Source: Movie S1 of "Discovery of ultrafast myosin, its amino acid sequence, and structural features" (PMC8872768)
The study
The authors clone the four myosin XI genes of the alga Chara braunii, express them as recombinant proteins, and measure their motor properties, asking which could account for cytoplasmic streaming in Chara cells. They also study myosin XI structure.

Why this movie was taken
It tests one purified myosin in a cell-free actin filament-gliding assay. The construct, chimeric CbXI-1, joins the motor domain of C. braunii myosin XI-1 to the six IQ motifs and coiled-coil of Arabidopsis myosin XI-F, with calmodulin as light chain. It was made with a baculovirus system. Myosin is held on a flat surface by anti-Myc antibody, and actin filaments are followed over it with 2 mM ATP and 150 mM KCl at 25 °C. Single grey-scale panel; the actin label and the identity of each bright spot are not stated in the text available. The menu at the right is the imaging software. Real time, about 15 s; printed clock 03:24:52 5 to 03:25:07 5 (last digit probably tenths of a second). White scale bar, length not given.

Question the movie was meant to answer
Do actin filaments move over this myosin, and if so, how and how fast?

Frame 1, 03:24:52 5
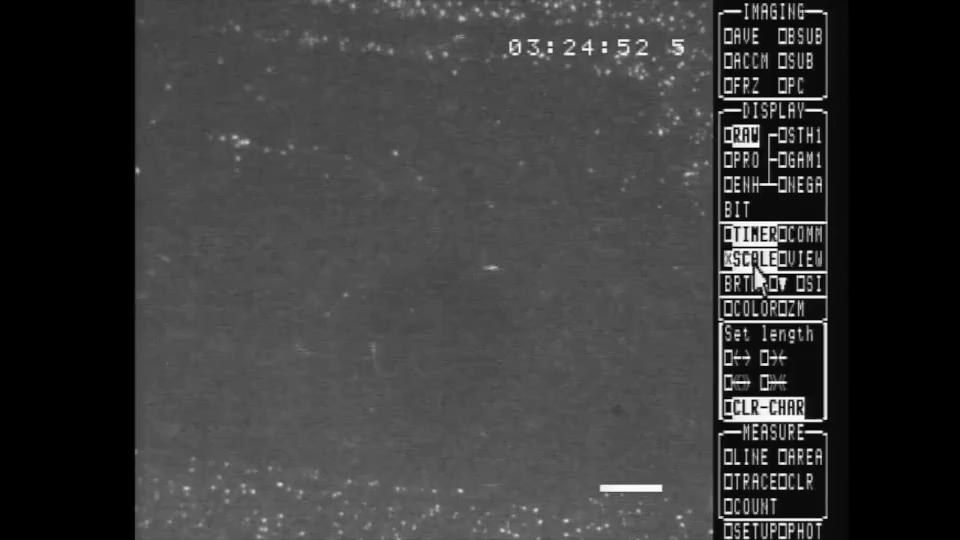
The system is a purified motor working outside the cell. In living *Chara*, streaming is known to arise when myosin XI on organelles walks along fixed actin bundles toward their barbed ends, dragging the cytoplasm along at tens of micrometres per second. Here the geometry is inverted: antibody anchors the tails of chimeric CbXI-1, so cycling heads should push free actin filaments, pointed end leading. Each head binds actin, swings its calmodulin-stiffened lever arm as it releases phosphate and ADP, then lets go when ATP binds. Gliding speed depends mainly on stroke size divided by the time a head stays strongly bound, so the assay probes how fast the *Chara* motor domain completes that attached phase. The 150 mM KCl weakens electrostatic attraction to actin, so only filaments held by enough heads should stay on the surface.

At this instant the central surface carries few actin candidates: one short bright streak near the middle and a few fainter ones. These could be short filaments, or filaments smeared by rapid gliding during the exposure. The many compact spots crowding the field's margins may be actin fragments, immobile clumps or debris. One frame cannot show which objects move, so motor activity is still untested.

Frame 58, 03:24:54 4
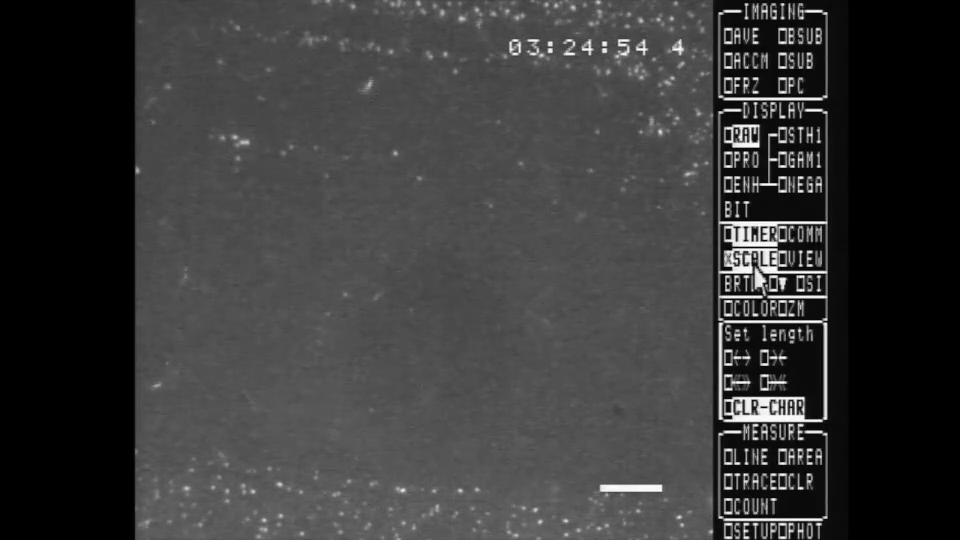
The myosin is active: actin filaments glide over the anchored CbXI-1 heads, and quickly. The central streak has left its starting place. It loops round and runs toward the crowded upper margin, while a second bright filament sweeps down, across and up past the fixed cluster of spots. A third, left of centre, curves through about three-quarters of a clockwise circuit. Each covers roughly 3.5 to 4.2 scale-bar lengths per second, and none clearly pauses.

The compact spots stay put, so the stage is not drifting, and the filaments' differing, turning paths argue against fluid flow. Sustained travel along the filaments' own long axes also argues against diffusion. Probably many heads act in relay, each releasing ADP and detaching early enough not to brake its neighbours. The turns probably begin at the free leading tip, which bends thermally, or is pushed sideways, before the next head catches it. Motion blur makes filament length unreliable.

Most marginal spots did not glide, so they are probably stuck fragments or debris.

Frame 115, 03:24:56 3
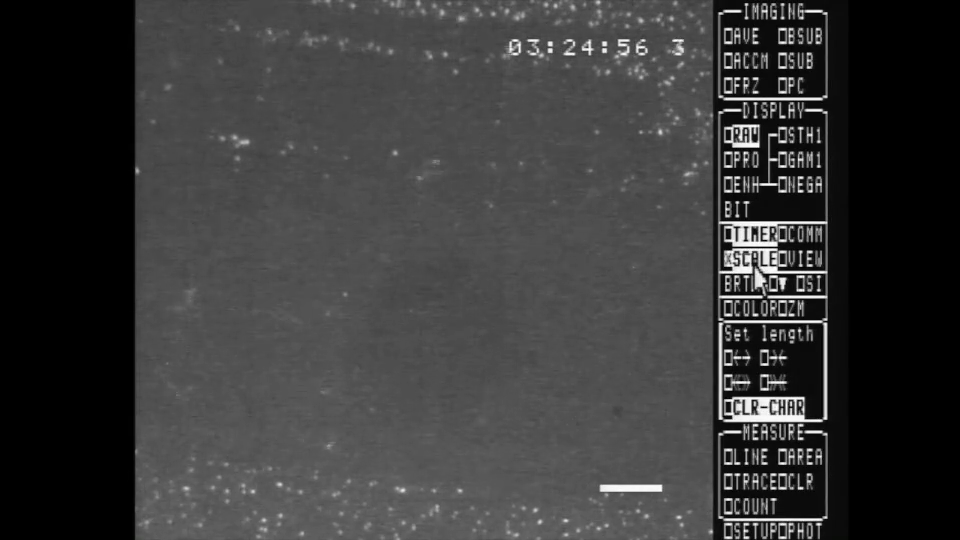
The anchored heads keep driving actin at about four scale-bar lengths per second, and gliding is now clearly a property of the whole motor-coated surface. One filament rises from beside the fixed central spots, circles clockwise through the central region, crosses its own earlier path about a second later and heads for the upper margin. The bright filament near that margin comes down toward the centre and swings back, and another from the upper right turns through roughly 160 to 190°, both also clockwise.

Similar speeds in different filaments and directions suggest that each head's attached time sets the pace, rather than how many heads happen to pull. Heads on flexible tethers can probably swivel to suit each filament, so actin polarity sets its direction.

The shared sense of turning may be chance, but the motor domain of the related *Chara corallina* myosin XI drives actin along clockwise paths, with the leading tip setting the curve (PMC12867714). CbXI-1 may likewise push slightly sideways.

By the end only faint streaks remain near the centre; blur dims moving actin, so this need not mean weaker motors.

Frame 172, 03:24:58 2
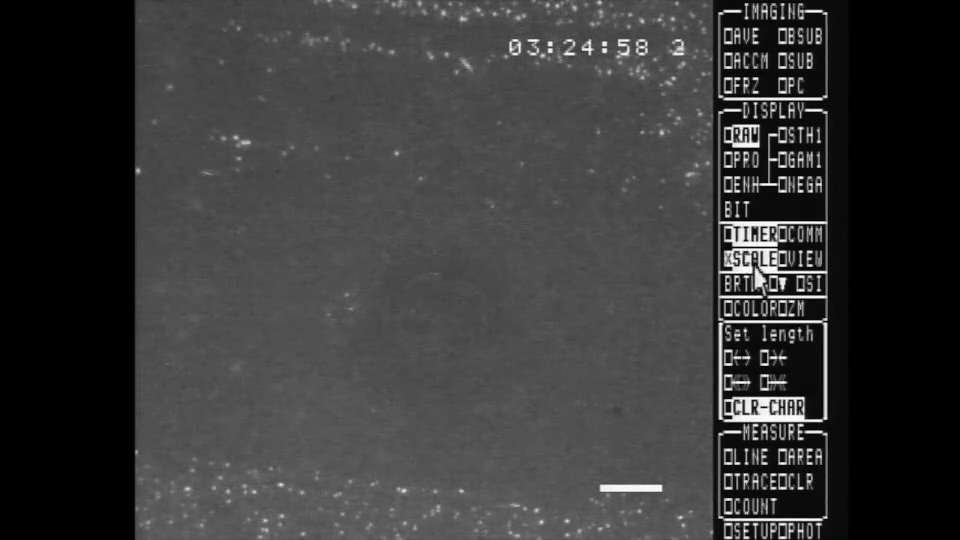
The anchored CbXI-1 heads keep propelling actin at an undiminished pace of about four scale-bar lengths per second, so the sparse centre at the end of the last interval reflected filament traffic, not failing motors. Several filaments cross the central surface together on curved, differently oriented paths, then leave it nearly empty again. A brief focus loss near 03:24:57 2 blurs even the stuck spots, so filaments fading then need not have detached.

The filament that circled the centre hooks clockwise again below the upper margin, runs to the left-hand cluster of stuck spots and makes another tight clockwise loop beside it, all near four lengths per second. A bright filament near the upper right turns about 170° in the same sense. Such tight turns cost no obvious speed, so bending resists little against the heads' combined pull. Their repeated sense makes purely random steering less likely.

The marginal spots remain stuck even as gliding actin passes close by, so motors there probably work and the spots are probably inert.

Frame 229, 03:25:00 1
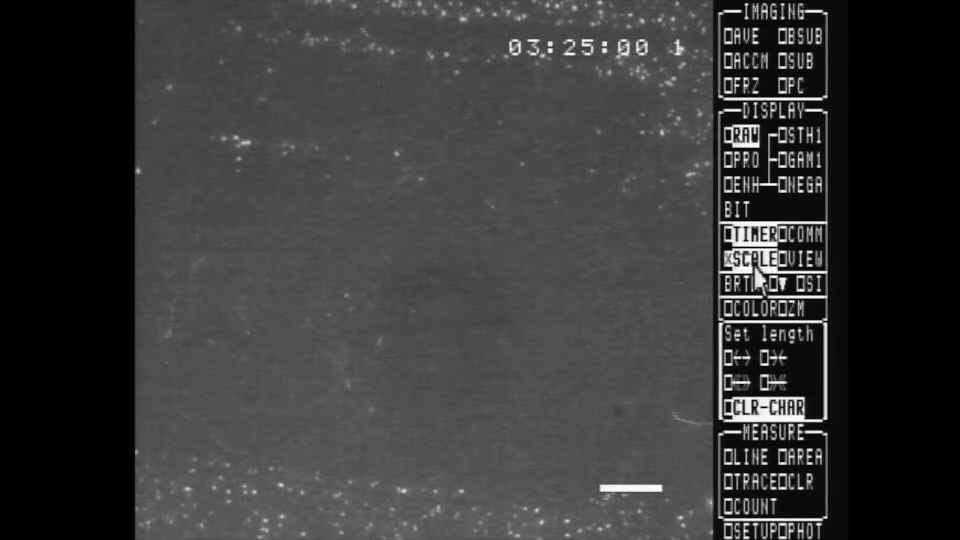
The CbXI-1 heads still drive actin steadily, and here they capture a filament from solution. Below the left-hand cluster of stuck spots a diffuse smudge stays in one place for at least 0.3 s, sharpens into a bright streak within about 0.1 s, and glides away past the fixed central spots at almost four lengths per second. It was probably actin hovering just above the surface until enough heads caught it. Its quick start suggests that a filament needs little time to reach full pace. A different filament, coming down beside the same cluster, turns out toward the left margin.

Well-followed filaments cover about 3.7 to 4.5 lengths per second. If the bar is 10 µm (a guess), that is near 40 µm/s. With a stroke near 19 nm, reported for *Chara corallina* myosin, each head could stay strongly bound for only about 0.5 ms, which implies very fast ADP release and ATP-driven detachment.

The surface empties while the stuck spots stay sharp, then refills. By the end two filaments pass near the central spots on opposing headings, which flow could hardly cause.

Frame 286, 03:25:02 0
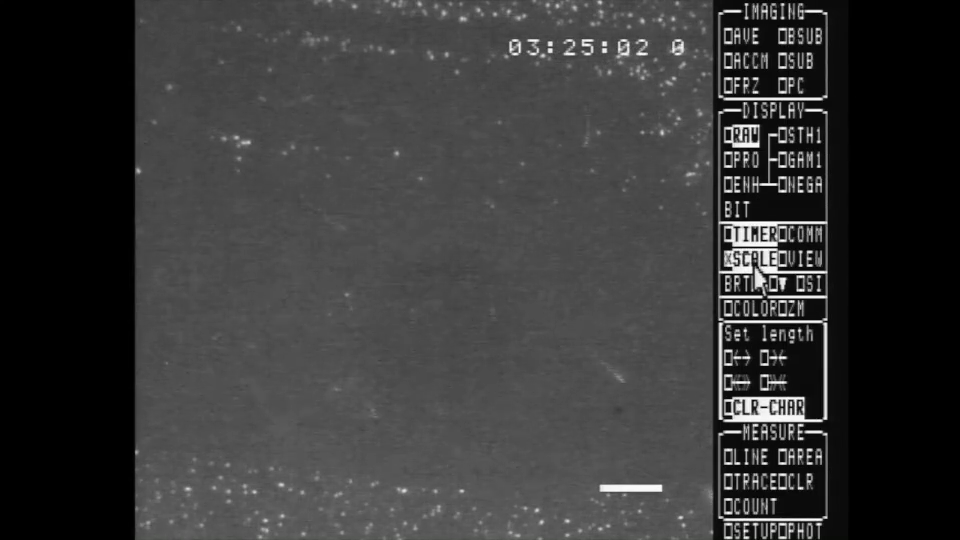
The heads keep gliding actin at a steady pace, but one filament shows that their grip can briefly hold it back. A bright filament rises beside the fixed central spots and, near 03:25:00 5, draws up into a compact spot that stays in place for about 0.3 s. It then lengthens again on a new heading, circles clockwise, crosses its own track and runs toward the lower right at about four to 4.4 lengths per second. Perhaps one damaged or slowly detaching head held the tip until it let go. The immediate return to full pace argues against any general slowing of the motors.

At that pace even ATP capture matters: in other myosins, 2 mM ATP typically takes a few tenths of a millisecond to detach a head, so ADP release must be about as quick or quicker. In most myosins, class XI included, ADP release mainly sets sliding speed (PMC8873201).

Diffuse smudges linger below the central spots while stuck spots stay sharp. They move far less than gliding filaments, so they are possibly actin just above the surface, unbound or poorly held at 150 mM KCl.

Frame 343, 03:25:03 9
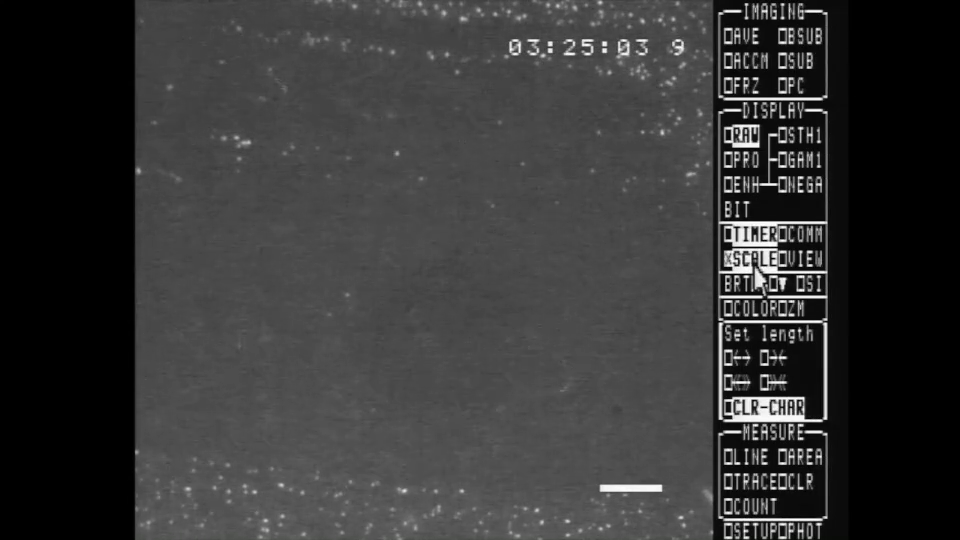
The anchored CbXI-1 heads keep actin gliding at about four lengths per second, yet one filament now stops and probably lets go. The bright filament to the lower right curves clockwise toward the scale bar at about 4.4 lengths per second, then becomes a compact spot that stays put for about 0.2 s. Over the next 0.3 s it dims into a diffuse smudge that lingers nearby, while the stuck spots stay sharp. Probably its tip was held, and the rest lifted off the surface until too few heads gripped it, as 150 mM KCl would favour. Bleaching would not make it diffuse.

Elsewhere the motors are unaffected. A filament from the upper right glides across and up out of view, covering about five lengths in 1.3 s, or 4.3 per second. A fainter one climbs from near the lower margin and arches over right of centre, at about 3.7 in its best stretch. If it is also shorter, fewer heads move it nearly as fast, as expected when detachment rate limits speed; blur could also make it look faint.

The middle is sparse at the end, but gliding continues, so there is no rundown.

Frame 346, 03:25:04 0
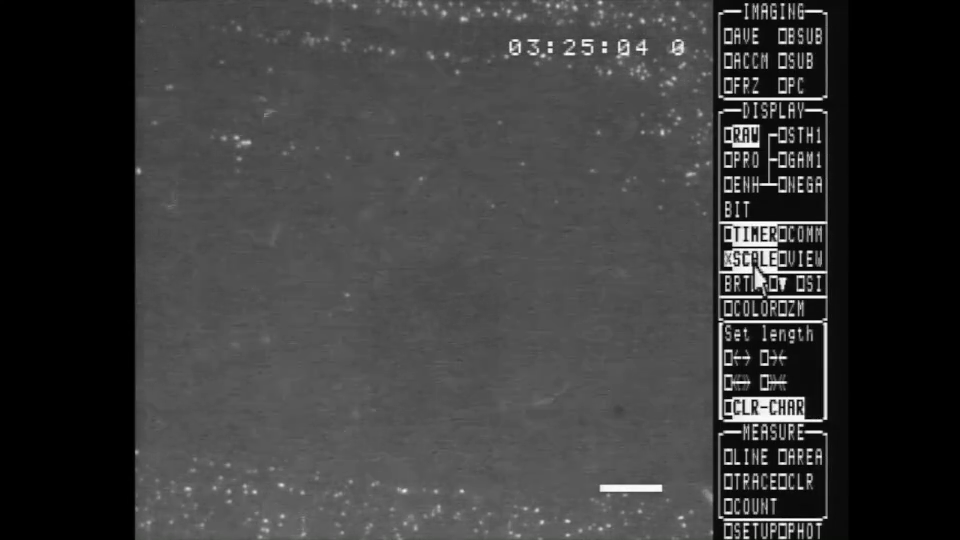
The anchored CbXI-1 heads carry at least three actin filaments through turns within about 0.1 s, a step short enough to make the links between positions secure. One filament descends toward the left stuck cluster, then hooks sideways. A second, right of centre, slides down and inward and lies as a gentle arc. The third, at the left margin, swings from roughly sideways to pointing down. Each shifts about 0.4 to 0.5 scale-bar lengths, matching four to five lengths per second, although faint, blurred ends limit precision.

All three turn clockwise. Heads pulling along a filament can keep its body moving while the free tip explores, or is pushed toward, a new heading.

A faint streak also appears below the left cluster with no visible approach path. It may be actin landing from solution or simply coming into view as its blur falls, so binding is not shown.

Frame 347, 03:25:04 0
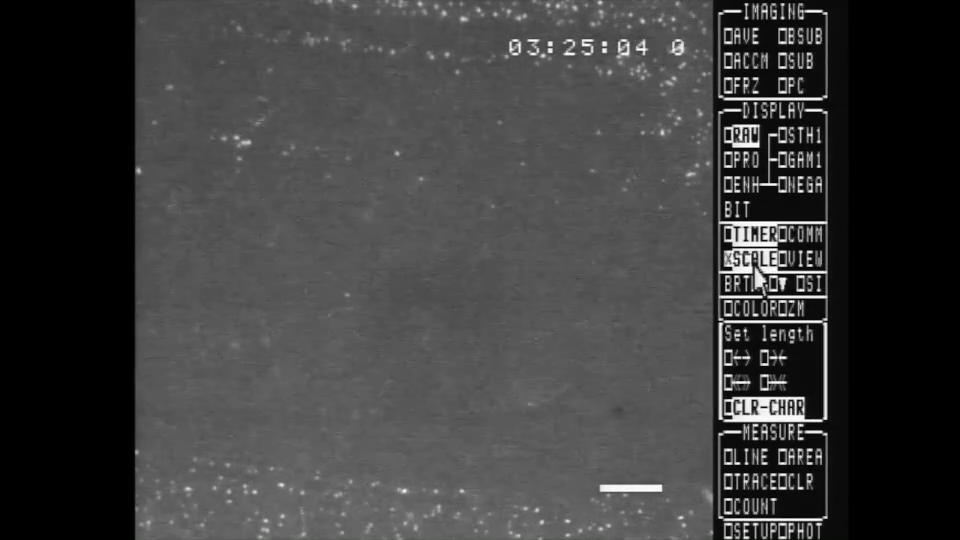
The heads keep gliding actin, though this interval, about 0.03 s on an unchanged clock, is too short to measure speed. The filament above the left stuck cluster moves a little nearer the cluster, and the arc right of centre slides further round its curve, each by about 0.2 scale-bar lengths. That is compatible with the earlier pace, given blurred ends. The left-margin filament dims, and the streak below the cluster fades.

The whole background brightens at the same moment, which makes faint actin harder to see without any change in binding. The two filaments still visible continue on their earlier curves, so detachment at 150 mM KCl is not needed to explain the fainter picture, although it remains possible for the two that faded.

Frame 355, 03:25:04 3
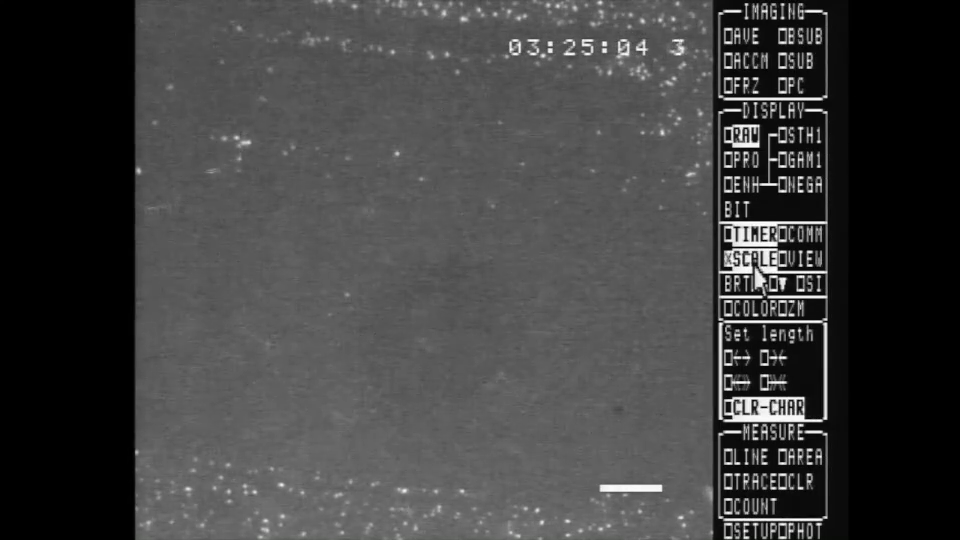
The CbXI-1 heads carry the faint filament above the left stuck cluster past it and round to the other side. It turns first down, then sideways, covering about one scale-bar length in 0.27 s, or four lengths per second, with its body following the tip round the curve. A second filament glides outward along the left margin, a turn that may continue the earlier swing there, though its dim stretch leaves that link uncertain.

The arc right of centre shortens and blurs as its tip turns up and inward, then stays near one place for about 0.1 s before the front emerges on the opposite side of the bend. So what looks like a slowly shifting smudge is this filament making a sharp hook. A tip held briefly by one head while others still push could fold it like this. Its bend is counter-clockwise at the end, opposite to most turns so far, so the motors do not force a single sense.

The rest of the central surface is almost bare, so overall activity is sampled by few filaments.

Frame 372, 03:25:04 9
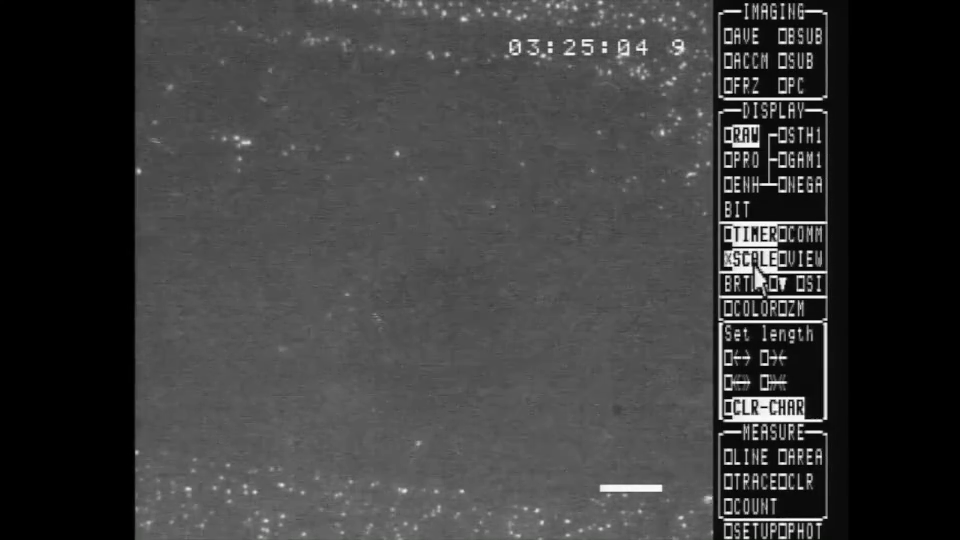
The CbXI-1 heads still move actin at their usual pace, although few filaments are in view. The hooked filament right of centre glides inward below the centre, then curves clockwise up to the fixed central spot, where it now lies as a short, steep streak. It covers roughly 2.5 to 3 scale-bar lengths in 0.57 s, or four to five per second.

A compact bright object leaves the spotted lower margin, where it had wavered as a diffuse patch, and runs upward about one length in 0.23 s. It is therefore gliding actin. Its sudden start suggests that heads caught or released an end that had been loosely held.

The filament below the left cluster makes a hairpin within less than half a length, waits about 0.1 s, and heads for the left margin. A tip snagged by one head while others push would explain both the fold and the wait. Such brief holds are local: neighbouring filaments keep moving, so motor rundown is not shown.

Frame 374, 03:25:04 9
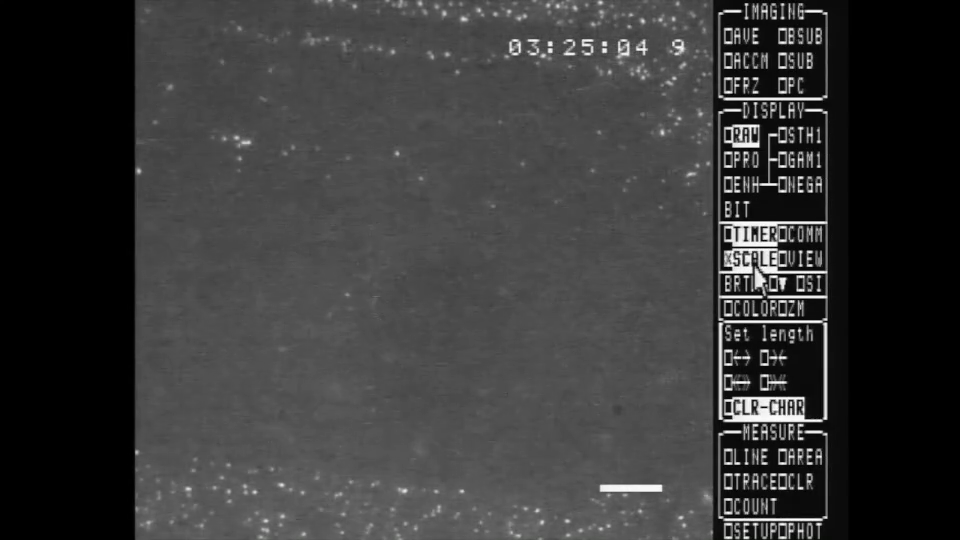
The CbXI-1 heads move two filaments and stop holding a third firmly, all within about 0.07 s. The steep streak beside the fixed central spot advances about 0.2 scale-bar lengths upward, near the usual pace. The small mark at the left margin slides out of view, as expected for the filament that was already heading there.

The compact bright object inside the lower margin stops and spreads into a smudge in place. The stuck spots stay sharp, so this is not general focus loss. Probably one part of this filament is held by a head while the rest lifts away from the surface, where fewer motors can grip it at 150 mM KCl. A complete release would also dim it, so the next positions matter: a freed filament should drift off, a tethered one should stay.

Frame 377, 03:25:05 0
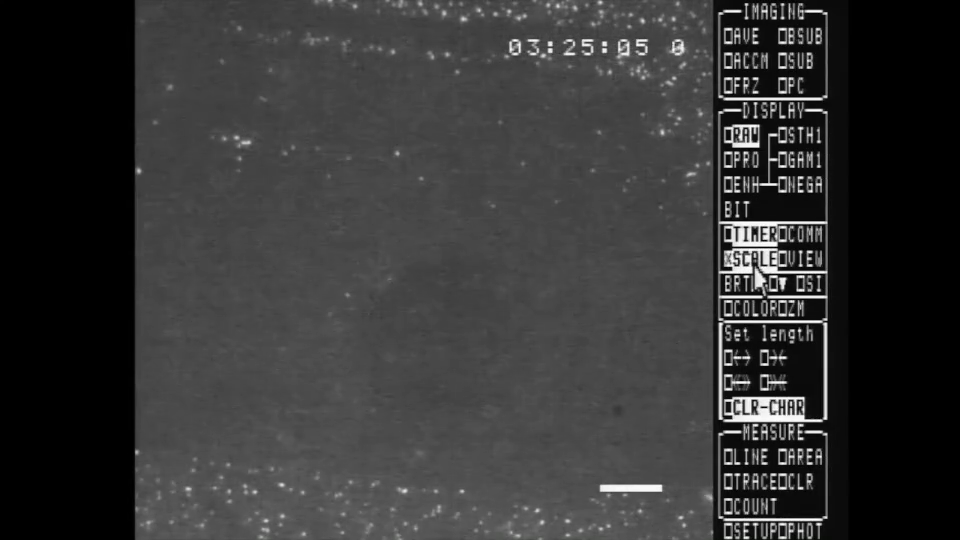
The CbXI-1 heads carry the dim filament past the fixed spot near the centre at full pace, bending clockwise from upward toward the right. It covers about 0.45 scale-bar lengths in roughly 0.1 s, or 4.5 per second, although its contrast is close to the noise in single frames.

The blurred object inside the lower margin does not move: it stays within about a twentieth of a length. Freely diffusing actin should have wandered further, so it is probably still tethered, by one or a few heads that have not yet let go. With 2 mM ATP most heads should detach within about a millisecond, so a hold this long suggests a damaged or unusually slow head, or a sticky patch of surface.

The rest of the open surface stays bare while the stuck spots persist. Few filaments are engaged with the motors in view, which limits the sampling of speed without showing that ATP-driven cycling has slowed.

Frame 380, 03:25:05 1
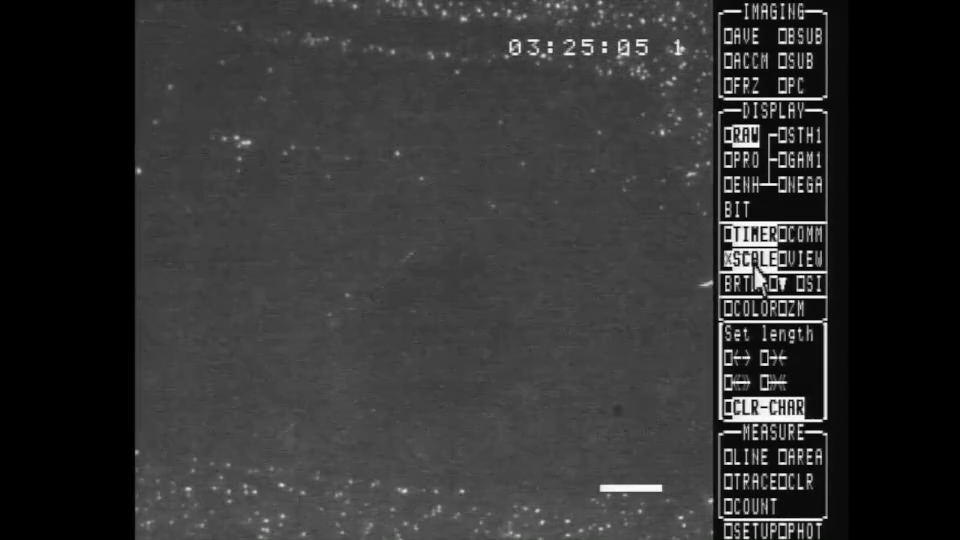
The CbXI-1 heads are still gliding actin at full pace. The dim filament near the fixed central spot keeps heading up and to the right, away from that spot, advancing almost half a scale-bar length in roughly 0.1 s, about 4.5 lengths per second. It lies as a thin streak along its path, as expected for a filament pulled along its own axis.

A brighter filament now comes into view at the right margin. Its inward end advances by about 0.13 length in one step of roughly 0.03 s, or about four lengths per second. One step is weak evidence alone, but it fits the established pace and suggests that motors beyond the visible edge are active too.

The blurred object inside the lower margin is still held where it stopped about a quarter of a second ago. Full-speed gliding close by means that ATP and active motors are plentiful, so this stop is a local hold rather than motor rundown.

